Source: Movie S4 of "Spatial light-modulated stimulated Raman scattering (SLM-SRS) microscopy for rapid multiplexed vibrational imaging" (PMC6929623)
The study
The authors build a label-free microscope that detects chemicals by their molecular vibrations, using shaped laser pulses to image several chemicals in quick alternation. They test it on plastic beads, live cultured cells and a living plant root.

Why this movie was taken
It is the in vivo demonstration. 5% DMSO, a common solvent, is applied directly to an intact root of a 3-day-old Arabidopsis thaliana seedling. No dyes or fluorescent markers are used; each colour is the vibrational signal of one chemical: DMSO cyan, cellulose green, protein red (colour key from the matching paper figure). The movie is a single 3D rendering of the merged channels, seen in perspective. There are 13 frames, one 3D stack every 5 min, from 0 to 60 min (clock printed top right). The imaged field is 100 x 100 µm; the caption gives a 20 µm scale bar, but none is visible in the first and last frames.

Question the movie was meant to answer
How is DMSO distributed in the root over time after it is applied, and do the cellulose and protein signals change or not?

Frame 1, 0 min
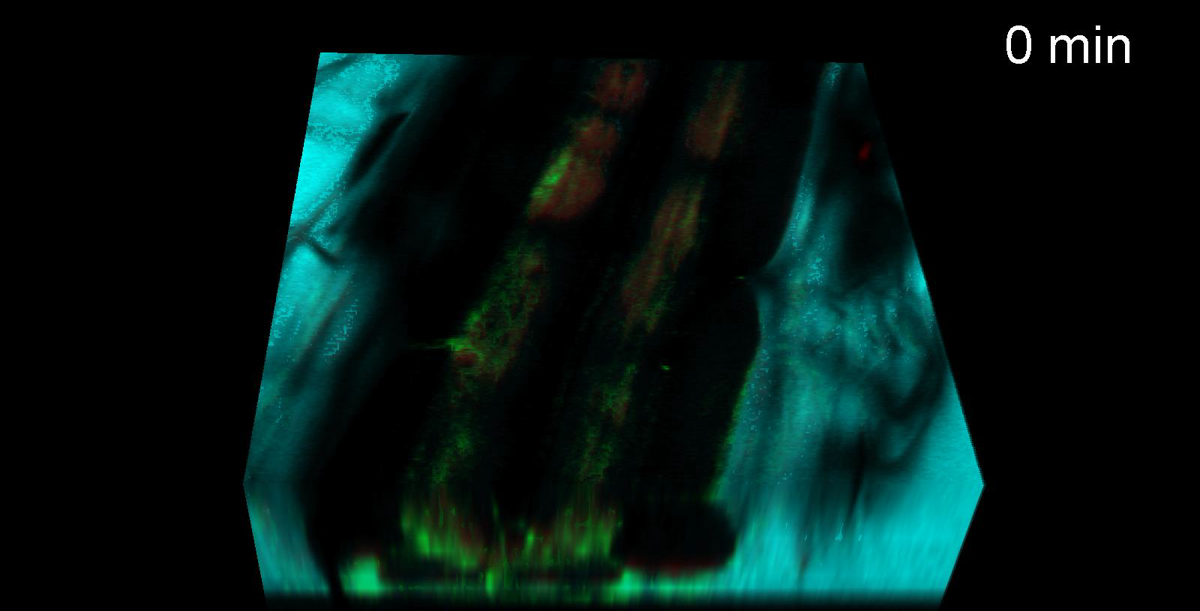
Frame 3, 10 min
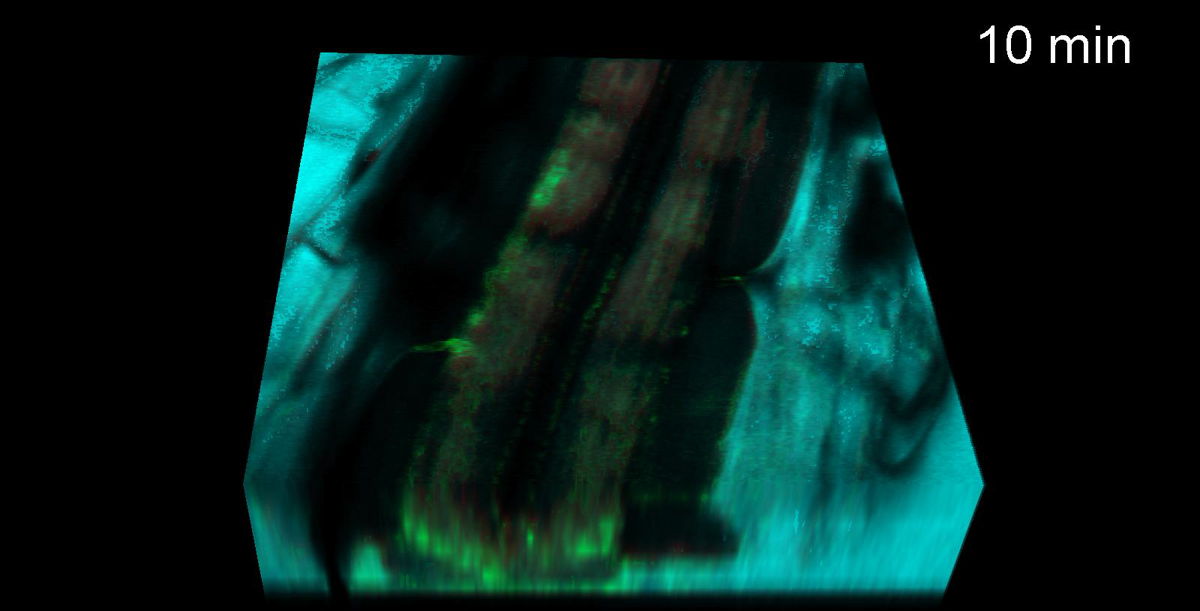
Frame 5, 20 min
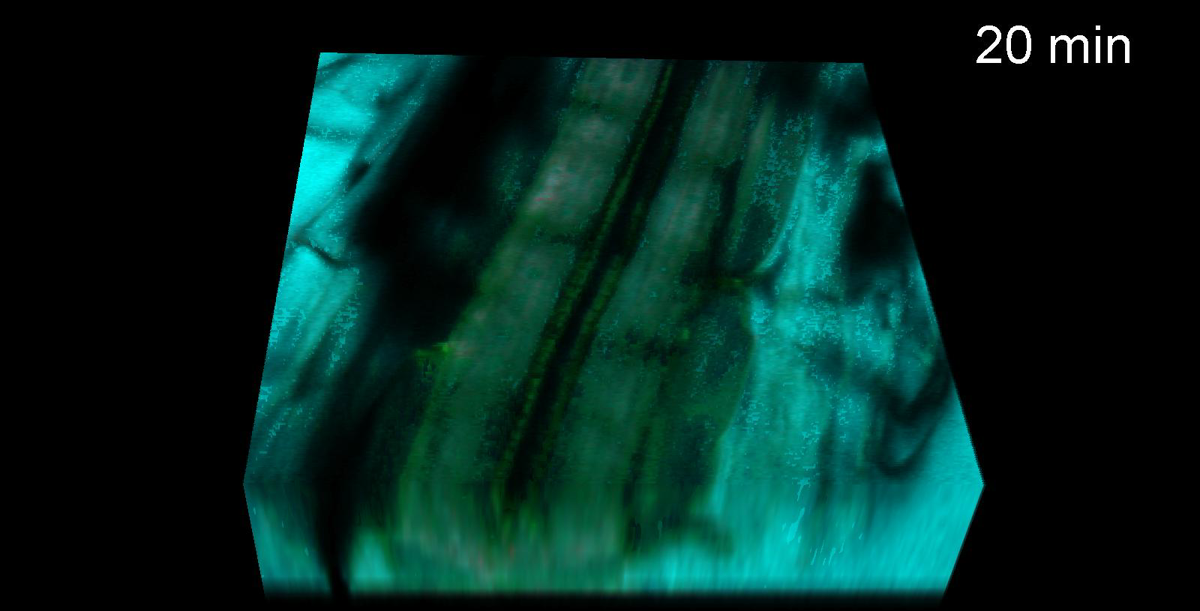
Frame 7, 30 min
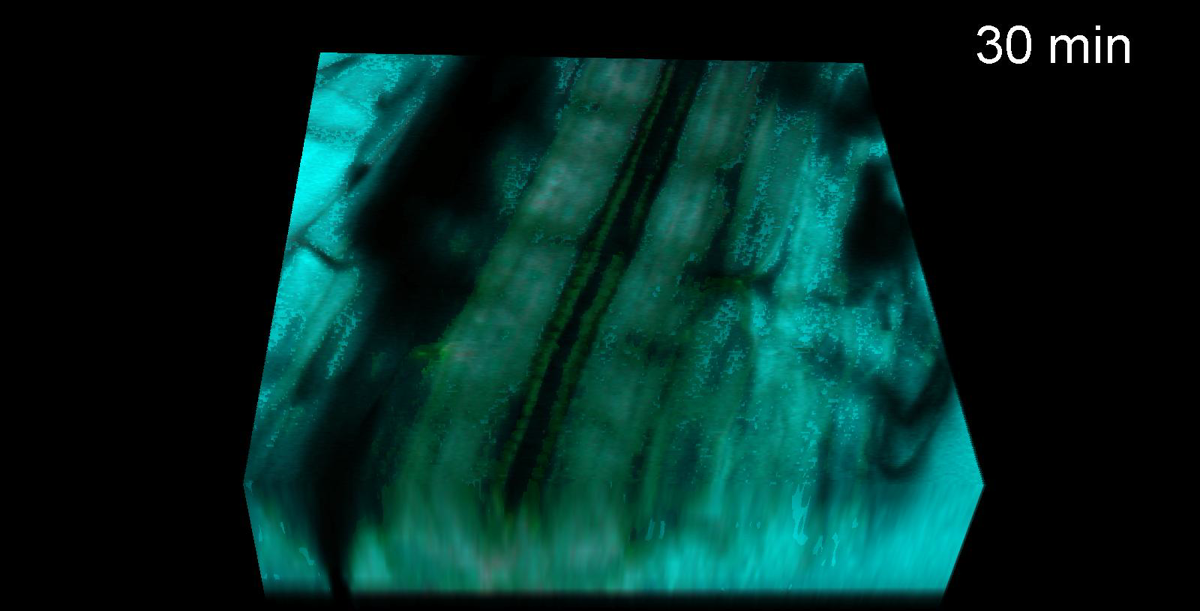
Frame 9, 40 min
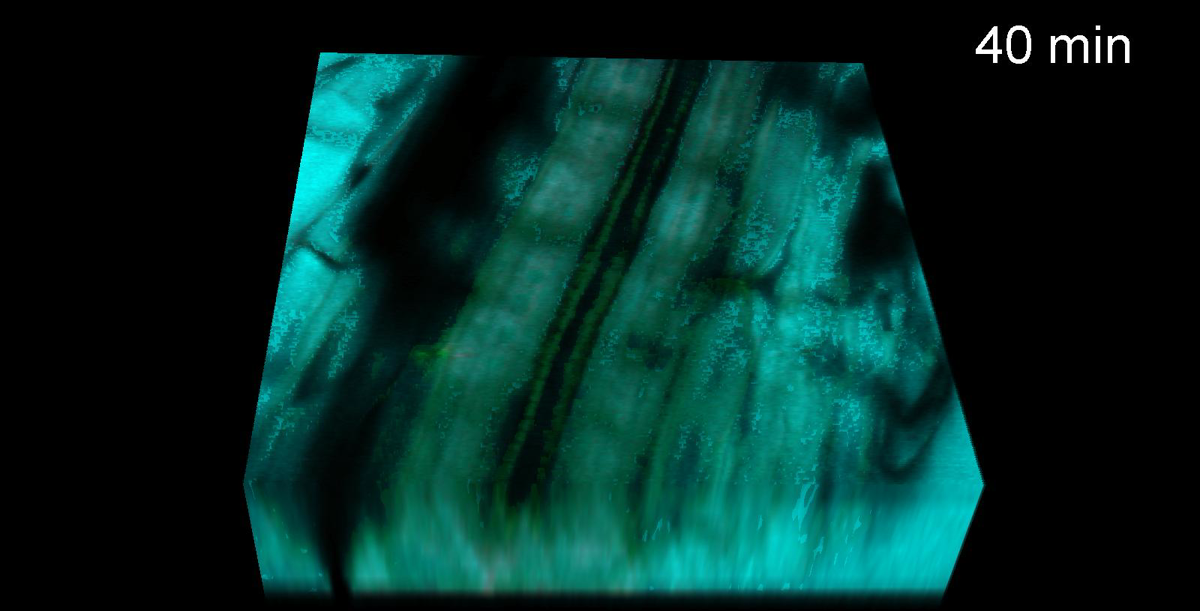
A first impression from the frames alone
Deeper files seem to gain DMSO before the rounded cell that lies between them and the source. Frames: by 10-15 min both inner files show a grey-teal signal along their length, while the rounded cell nearer the flank is still mostly dark and only catches up from 20 min. Established knowledge: a solute passing radially through that cell should raise it first. Inference: DMSO may bypass the big vacuole through walls, thin peripheral cytoplasm or neighbouring cells above, below or along the axis, leaving the vacuole as a slow side compartment. Alternatively, the early inner signal may be C-H crosstalk from protein rather than DMSO. The notes report both rates but not this inverted order.

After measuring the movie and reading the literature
Inner root cells gain DMSO slightly early
In one root soaked in DMSO, inner cells begin to gain solvent signal one to four minutes before a larger rounded cell nearer the source, but about half of the visible head start was there at time zero, and the cause cannot be settled from this movie.

What this movie cannot supply comes first: there is no DMSO-free root, no deuterated DMSO, no raw optical section and no second root. Everything below is one root, five inner-file cells and two rounded cells.

The appearance is there. At 10-15 min the inner files look grey-teal and the rounded cell darker. In blue, my proxy for DMSO, the adjacent file reads 27 and 37 and the rounded cell 18 and 29. But the files were already brighter at 0 min. They are protein-rich, and protein and cellulose both have signal under the DMSO masks. Subtracting each starting level halves the pooled half-time gap, from 2.9 to 1.4 min. The idea that the rounded cell waits until 20 min is largely a colour effect: green jumps and red falls in the files at that frame, while blue rises smoothly.

A lead nevertheless survives. Files reach a quarter of their final gain before the level-matched rounded cell in 5 of 5 comparisons, by 1.3-3.8 min, each interval excluding zero. At half of the gain it is 4 of 5, and only 2 of 5 intervals exclude zero. The two files touching the rounded cells lead in 12 of 12 correction settings; the left middle cell leads in 0 of 6. The lead fades with low-percentile pixels (2 of 5) or strong display gamma (3 of 5). Comparisons share the two rounded cells, frames are 5 min apart, and intervals cover pixel scatter only, not depth mixing or brightness scaling.

The method does see large delays: the flank has a half-time of 7 min, and under the rounded cell half-time climbs from 6 to about 20 min with distance from solvent.

Cause is untested. A vacuole bypass would give an initial lag, as seen, but the strip between rounded cell and file is the latest place, about 24 min, and signal in the rounded cell rises toward the flank. Solvent also lies beneath the rounded cell from the start, so the flank is not the only source and a strict outside-to-inside order need not hold. Unequal baseline and rendering remain my leading account, at about 55%.

The paper reports a fast epidermis, slow core and steady state at 30 min, without a cell order or DMSO curve (all panels of Figure 8; supplement). The nearest paper, on deuterated DMSO in mint shoot tips, shows penetration but, in the passages read, not this order; inner-only water signal after tip feeding is known in Arabidopsis. What is left as new is small and unproven.

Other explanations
(1) Files supplied from below or along the axis, so the rounded cell is not an obligatory step: about 22%. FOR: DMSO lies under the rounded cell at 0 min and the file underside gains early; upper cells are earlier than lower in both right file and rounded cells (16.6 and 16.9; 17.3 and 19.3). AGAINST: file half-times are about 15-19 min with no clear depth trend, so no direction is resolved.

(2) Bypass of a slow vacuole through walls or thin cytoplasm: about 18%. FOR: the lead is largest and most consistent at 25%, as a slow compartment with an initial lag would give. AGAINST: the strip between rounded cell and file is the latest on the transect (24-24.5 min), although shading or a moving edge could do this; signal inside the rounded cell rises toward the flank (20 to 36 across the cell at 15 min), as direct entry from the flank or blur would give; vacuole identity is inferred, not labelled.

(3) Pure protein crosstalk with no early DMSO in files: about 3%. Corrected curves still rise.

(4) Optical clearing raising all signals: about 2% as sole cause. Red and blue rise together by region mean in some files from 0 to 15 min, but pixelwise red and blue gains are negatively related in files.

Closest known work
Nearest by substance and method: PMC10304857 (opened, passages): CARS of d6-DMSO in mint shoot tips; signal across layers about 10 min after exposure, uneven intensities. Same solvent, living plant tissue; differs by C-D band, 15% DMSO, shoot tip, and no filling order between vacuolated and inner cells in the passages read.
PMC8333316 (opened, passages): Raman of D2O in Arabidopsis roots; D2O fed at the tip appears in inner and not outer tissues further up. Precedent for inner-before-outer by axial flow; differs in solute and in feeding only the tip.
PMC8003852 (opened, passages): d6-DMSO pools in organelles of rice culture cells; compartment differences, no radial order.
PMC11558102 (opened, passages): SRS of D2O metabolism in Arabidopsis; no DMSO kinetics in those passages.
Left as possibly new: only a small early lead of inner files over two rounded cells for DMSO in one root. Not found in 6 searches.

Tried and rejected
My first draft called this an artefact and said two of three left-file cells were no earlier; the per-cell table does not support that (left low leads in 4 of 6 settings) and the bootstrap found a consistent 25% lead, so I withdraw both. Also rejected: drift (at most 0.9 px per step), saturation (at most 46 pixels), repeated frames, pure protein crosstalk. The earlier S1 'pure DMSO' value of 130 came from bright-selected pixels; unselected it is 99. Bright speckles raising the rounded-cell plateau were tested: with the median pixel the half-time lead is still 4 of 5, with the 20th percentile 2 of 5.

